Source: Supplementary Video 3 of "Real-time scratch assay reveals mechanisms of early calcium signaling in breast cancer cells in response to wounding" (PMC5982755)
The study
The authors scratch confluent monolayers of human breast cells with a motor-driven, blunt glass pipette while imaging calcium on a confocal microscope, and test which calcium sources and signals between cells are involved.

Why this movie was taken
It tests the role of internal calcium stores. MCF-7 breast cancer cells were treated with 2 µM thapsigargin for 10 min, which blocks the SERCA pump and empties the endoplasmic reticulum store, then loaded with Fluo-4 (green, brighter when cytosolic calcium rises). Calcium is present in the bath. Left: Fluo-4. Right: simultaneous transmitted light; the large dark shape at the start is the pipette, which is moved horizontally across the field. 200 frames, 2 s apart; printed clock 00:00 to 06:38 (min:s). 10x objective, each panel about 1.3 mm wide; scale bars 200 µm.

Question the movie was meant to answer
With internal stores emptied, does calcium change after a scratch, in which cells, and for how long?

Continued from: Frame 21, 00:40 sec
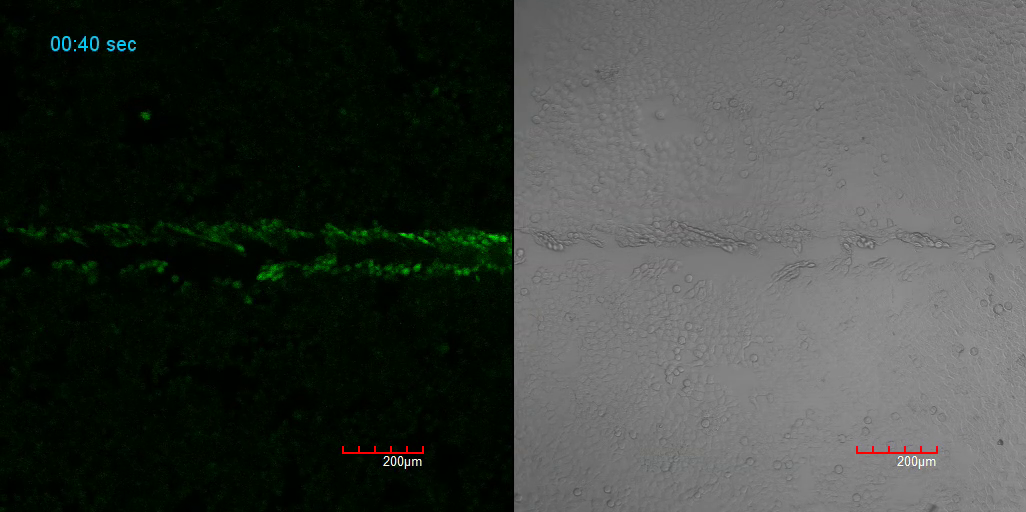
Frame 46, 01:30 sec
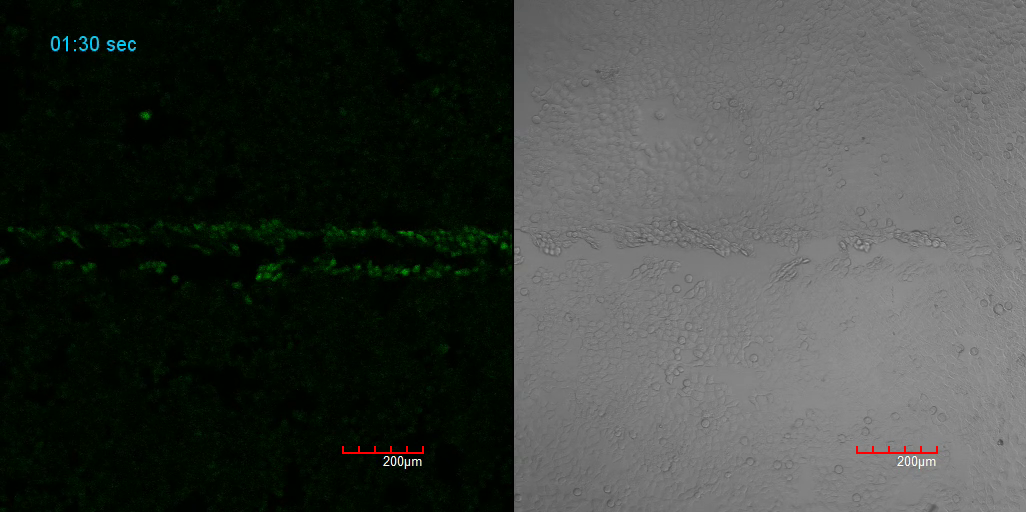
With no new strain, the wounded cells lose a third to more than half of their added Fluo-4 signal over 50 s, fastest in the first 20 s, but do not return to rest. Both borders remain above the resting sheet, even along the oldest part of the cut, now about 80 s after contact. The isolated bright cell has not dimmed, which argues against bleaching or focus drift as the whole cause. Plasma-membrane pumps are probably working against continued entry through damaged membranes or open channels, without help from SERCA, although dye leakage would also dim cells.

The fade is strongest between the arms at the end of the track, where the broad patch resolves into two borders. Those crushed cells probably leaked dye, pulled back toward the margins, or cleared calcium sooner. The flap fades least.

The peeled rope shortens and thickens into bunched, rounder cells, suggesting slow elastic or actomyosin-driven recoil, so part of its change in Fluo-4 may reflect shape.

The intact sheet still shows no wave, which makes a delayed spread from the wound less likely. A faint glow beside the cut during the scratch has faded again; it was as strong over cell-poor patches as over cells, so it was probably scattered light or spilled dye.

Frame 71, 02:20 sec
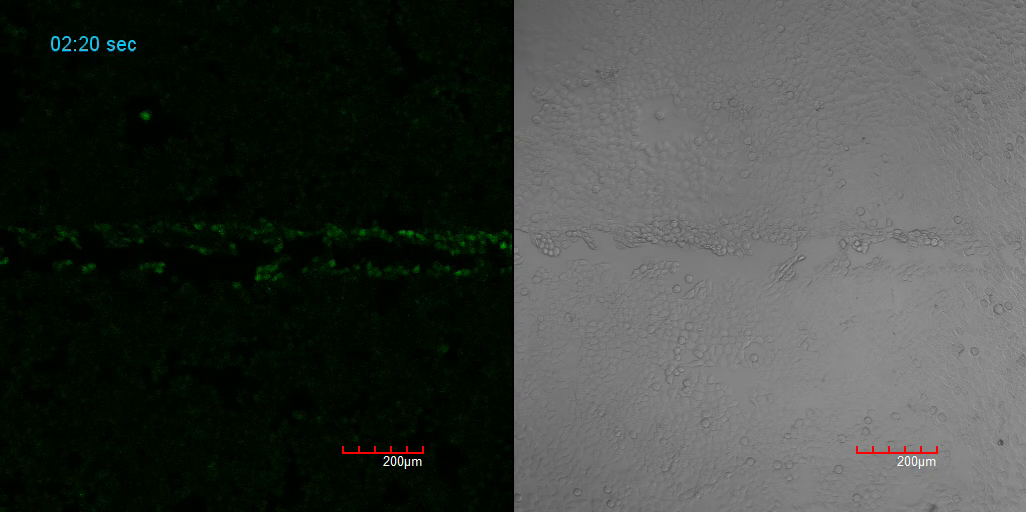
The wounded cells keep losing Fluo-4 signal slowly and unevenly, so recovery appears to be set cell by cell. The still-attached margin opposite the rope, toward the end of the track, loses nearly half of its remaining excess, and many low-signal border cells approach the resting level. The bunched rope near the end loses only about a tenth, and clumps at the cut stay clearly raised about 100 s after the pipette left. Lightly strained cells have probably resealed and let plasma-membrane pumps catch up, while badly torn ones still admit calcium. Without SERCA, clearance should be slower, but dye loss could produce the same fade.

The isolated bright cell and the resting sheet are not dimming, so bleaching or focus drift is unlikely to explain the fade.

The peeled strands and the flap are still rearranging: stretched cells round up into beaded clumps and the flap bunches toward its attached end. Released tissue therefore keeps recoiling slowly, and part of its change in brightness may reflect shape. The gap shows no visible closure, and no calcium wave enters the intact sheet.

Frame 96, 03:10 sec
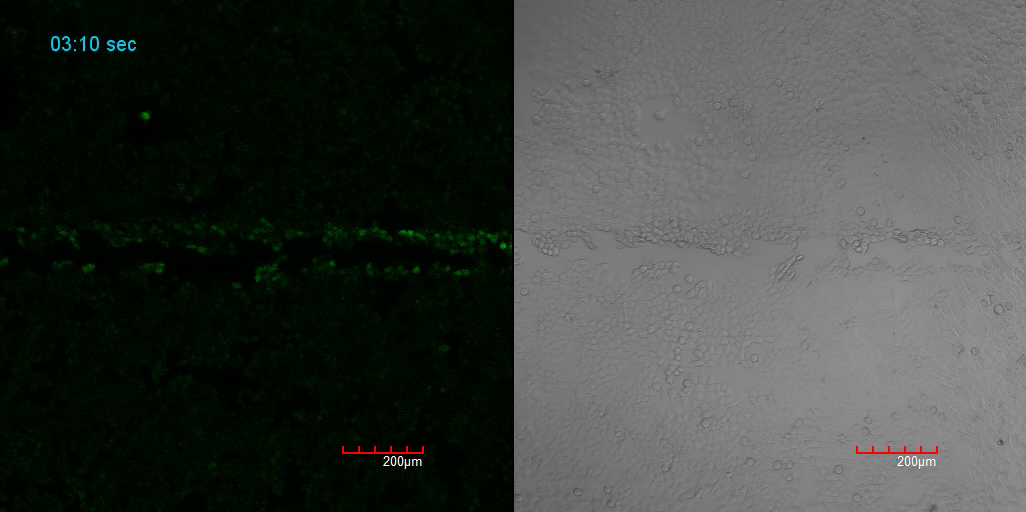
The wounded cells have entered a slow tail of recovery, with no abrupt drop, but they do not share one rate. Over these 50 s the flap and the attached margin opposite the rope lose nearly a third of their remaining excess, whereas the bunched rope at the end of the track loses less than a tenth and stays well above the resting sheet about 150 s after the pipette left. The slowest cells may be the last to reseal, with small calcium leaks nearly balancing plasma-membrane pumping without SERCA, although dying cells that still retain dye would look similar.

The isolated bright cell holds steady, which again argues against bleaching or focus drift.

The peeled clumps now nearly keep their shape, so their remaining fade is more likely clearance or dye loss than recoil; the flap is still bunching slightly. The gap does not visibly narrow. No calcium wave enters the intact sheet, but the cells within about 100 µm of the cut begin to brighten very faintly on both sides. This creeping rise has no front and may reflect slow calcium entry.

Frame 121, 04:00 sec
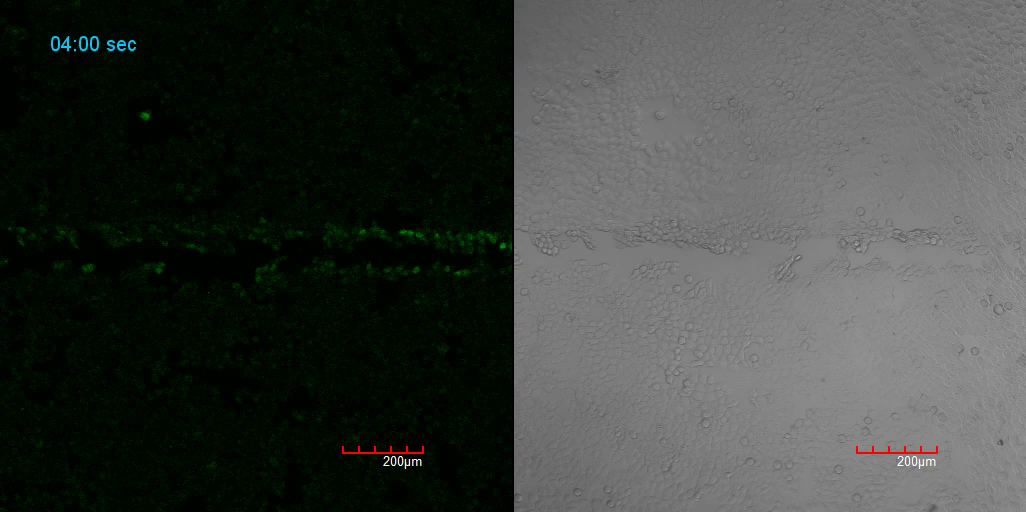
The wounded cells stay in the slow tail of recovery. Fluo-4 slips a little further over these 50 s, most clearly in the flap, which loses about a fifth of its excess, while scattered edge cells remain above the resting sheet about 200 s after the pipette left.

The rope side at the end of the track is still the brightest long stretch. Wound age cannot explain this: those cells were hit only about 30 s after the first ones, yet they are brighter now than the oldest border was at 03:10, when its wound was younger. The opposite margin at the same place, wounded at the same time, has faded much further. The rope-side cells probably suffered more damage, so calcium entry still nearly matches plasma-membrane pumping without SERCA, although more retained or piled-up dye could contribute.

Torn clumps and the flap nearly keep their shape. The gap does not visibly narrow, as expected, since epithelial sheets usually migrate only micrometres to tens of micrometres per hour. The faint brightening of attached cells nearest the cut creeps on, but no delayed wave forms.

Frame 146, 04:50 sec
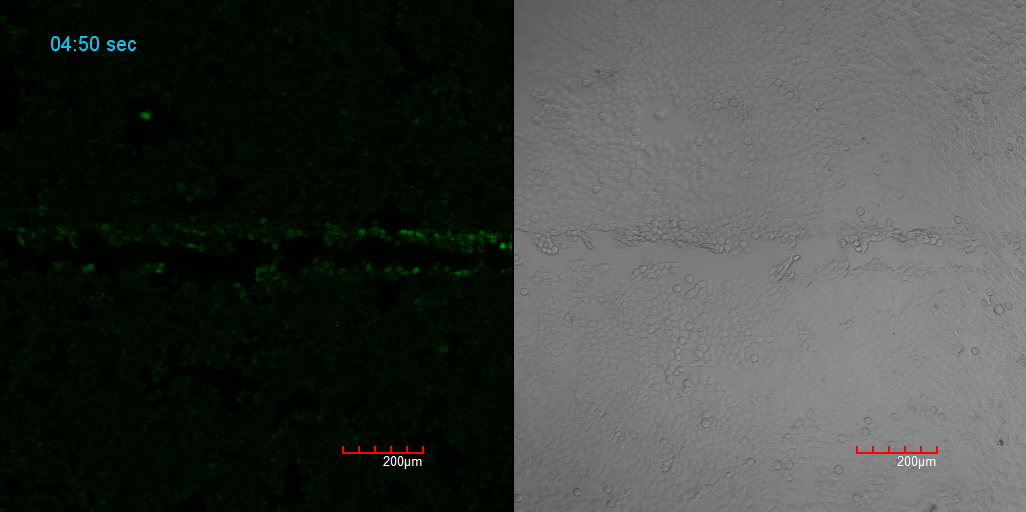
The wounded cells are close to a plateau. Over these 50 s the border loses only a few per cent of its excess Fluo-4, and much the same edge cells stay above the resting sheet about 250 s after the pipette left. The rope side at the end of the track is still the brightest stretch. Such a level could persist where entry through leaky membranes or open channels nearly balances plasma-membrane pumping without SERCA, although damaged cells that have lost control of calcium but kept dye would look the same.

No border cell visibly flashes or oscillates. In other cells, repeated calcium spikes usually need stores that SERCA can refill, so their absence fits emptied stores, but weak stimulation would also explain it.

The flap, peeled clumps and gap hold their shape. No wave enters the intact sheet, but since 02:20 its cells have brightened faintly, by about 15% within 100 µm of the cut and about 5% at 250 µm. Store-operated entry, or mild damage near the edge, could cause such a slow, graded rise; slow dye changes could too.

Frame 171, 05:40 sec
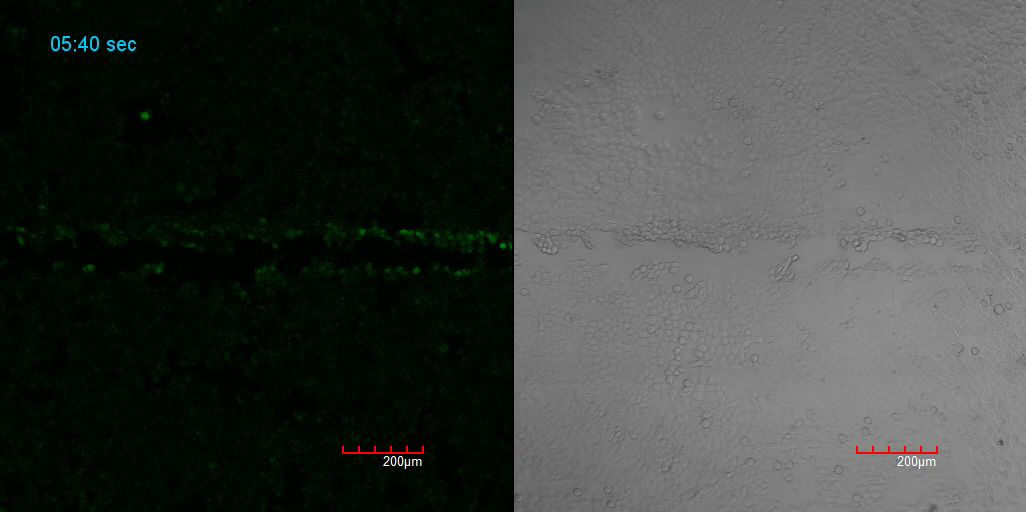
The wounded border stays raised but still creeps downward, losing about 6% of its excess Fluo-4 over these 50 s. Much the same edge cells remain above the resting sheet, and the rope side at the end of the track remains the strongest stretch about 300 s after the pipette left.

This persistence narrows the mechanism. Fluo-4 is a small dye that should escape through a large open tear within minutes, so cells still bright have probably resealed at least partly. Small residual leaks, open channels or weakened plasma-membrane pumping, without SERCA, fit better. Store-operated entry alone is unlikely to explain the border, since thapsigargin should open Orai channels across the whole sheet, yet the rest of the sheet has brightened only faintly. Dye compartmentalised inside damaged cells remains possible.

The slow brightening of attached cells beside the cut has stopped rising. The torn clumps, flap and gap hold their shape, and no late wave enters the intact sheet.

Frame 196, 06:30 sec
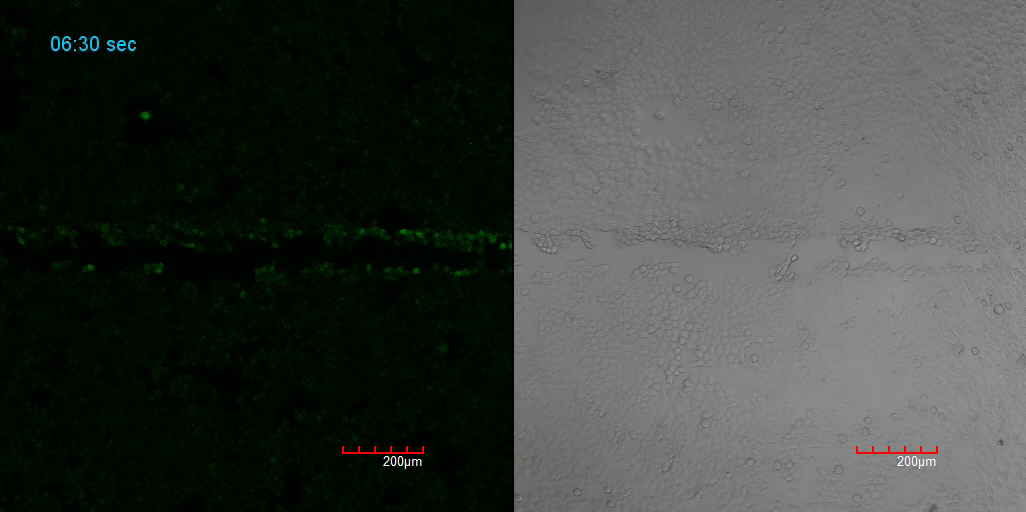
The wounded border is still raised near the end of the recording and still slipping, by about 6% of its excess over these 50 s. The same scattered edge cells stay above the resting sheet about 350 s after the pipette left, with the rope side at the end of the track still strongest. The torn clumps and gap do not visibly change.

For the question asked, cytosolic calcium rises within seconds in cells the pipette touches or strains, fades over the next few minutes, and stays partly raised in some border cells for over 6 min, with no visible wave into the intact sheet.

The study's companion movies sharpen this. The untreated scratch sends a wave hundreds of micrometres into the sheet, so its absence here fits emptied stores. The untreated border also stays raised to the end, at a similar level, so missing SERCA uptake is not needed to explain persistence. With bath calcium removed the border returns to rest within about 3 min, so persistence probably depends on entry from the bath. Retained dye in dying cells remains possible, and each condition is one recording.

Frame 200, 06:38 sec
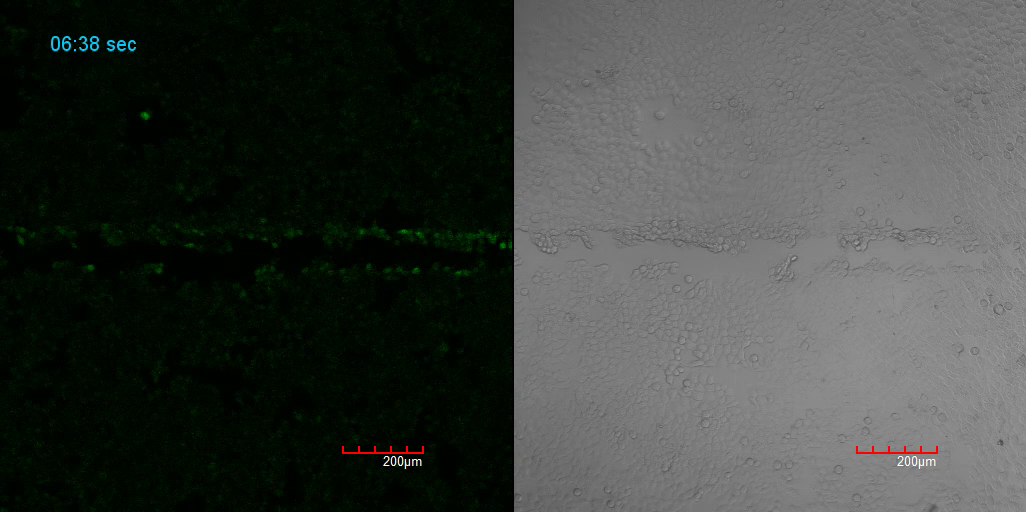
The wounded border does not visibly change over these last 8 s. The same edge cells keep Fluo-4 above the resting sheet, strongest on the rope side at the end of the track, with differences no larger than flicker. The flap, clumps and gap hold still, and no late wave enters the intact sheet.

The recording therefore ends before these cells recover, so about 6 min is only a minimum duration for their raised signal, and the movie cannot separate slow recovery from permanent loss of calcium control. Fluo-4 brightness also depends on how much dye each cell holds, so the plateau cannot be read as a calcium concentration. A longer recording, with a marker of membrane integrity such as propidium iodide, would help distinguish surviving cells that still admit calcium from dying ones.

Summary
MCF-7 cells normally keep cytosolic calcium low with plasma-membrane pumps and SERCA. With SERCA blocked and stores emptied, as the background and the companion movies suggest, a rise should depend mainly on bath calcium. The sheet is dim at 00:00; the tip drags signal into the field by 00:06. As it tears through the sheet, the Fluo-4 front moves with it from roughly 20 to 60 µm/s, so direct loading rather than a self-propagating wave sets the pace. Part of the crescent at the glass may be debris: a similar ring travels with the tip even with both calcium sources removed. The borders left behind are the surer response: crushed, stretched and peeled cells stay bright after release. The pipette has left by 00:40. Border signal falls by a third to a half or more by 01:30 and nearly levels off from about 04:00, still slipping about 6% per 50 s. Continued entry balanced by plasma-membrane pumping could explain this, as could dye retained in dying cells. Attached cells near the cut brighten by only about 15% between 02:20 and 04:50. The gap does not visibly close, and no wave crosses the intact sheet.

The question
Yes: calcium rises after the scratch, chiefly in cells the pipette touches or strains, in borders a few cells deep (00:18, 00:22, 00:36). Few cells beyond them respond. The signal fades over minutes (03:10), but some border cells remain raised at 06:38, at least 6 min after contact; the recording stops before recovery. In the untreated scratch a wave spreads hundreds of micrometres, with about six times the peak responding area, so its absence here supports a need for stores. Blocking ATP signalling confines the response similarly, so confinement alone does not identify the step. The untreated border stays raised too, so persistence does not need emptied stores; without bath calcium it returns to rest, which points to entry from the bath. The treatment is not labelled in the frames, depletion is not measured, and each condition is one recording.

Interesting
1. Deformed tissue does not share one fate. From 00:40 to 06:38 the bunched rope dropped at 00:38 keeps about 40% of its excess Fluo-4, the flap about 20%, and the attached margin opposite the end of the rope about 12%; some rounded cells in the peeled clumps look dark. Damage, dye loss or rounding out of focus could each contribute. Moderate confidence. Test with propidium iodide, a calcium-insensitive dye and z-stacks.

2. Stretches of freshly cut edge stay nearly dark between bright patches (00:22, 00:26). Lying beside a wound may be insufficient, with strain or membrane damage setting the response. Fairly confident of the pattern, less of its cause. Test by mapping strain and dye entry cell by cell, and by blocking Piezo1.

3. The rope side at the end of the track stays brightest at 03:10 and 06:38, while the opposite margin there fades. A wound age difference of about 30 s cannot explain this, nor can tip speed alone, since both sides met the same tip. Heavier peeling, piled-up dye or focus may differ. Low confidence. Test by varying pressure and speed separately, with ratiometric Fura-2.

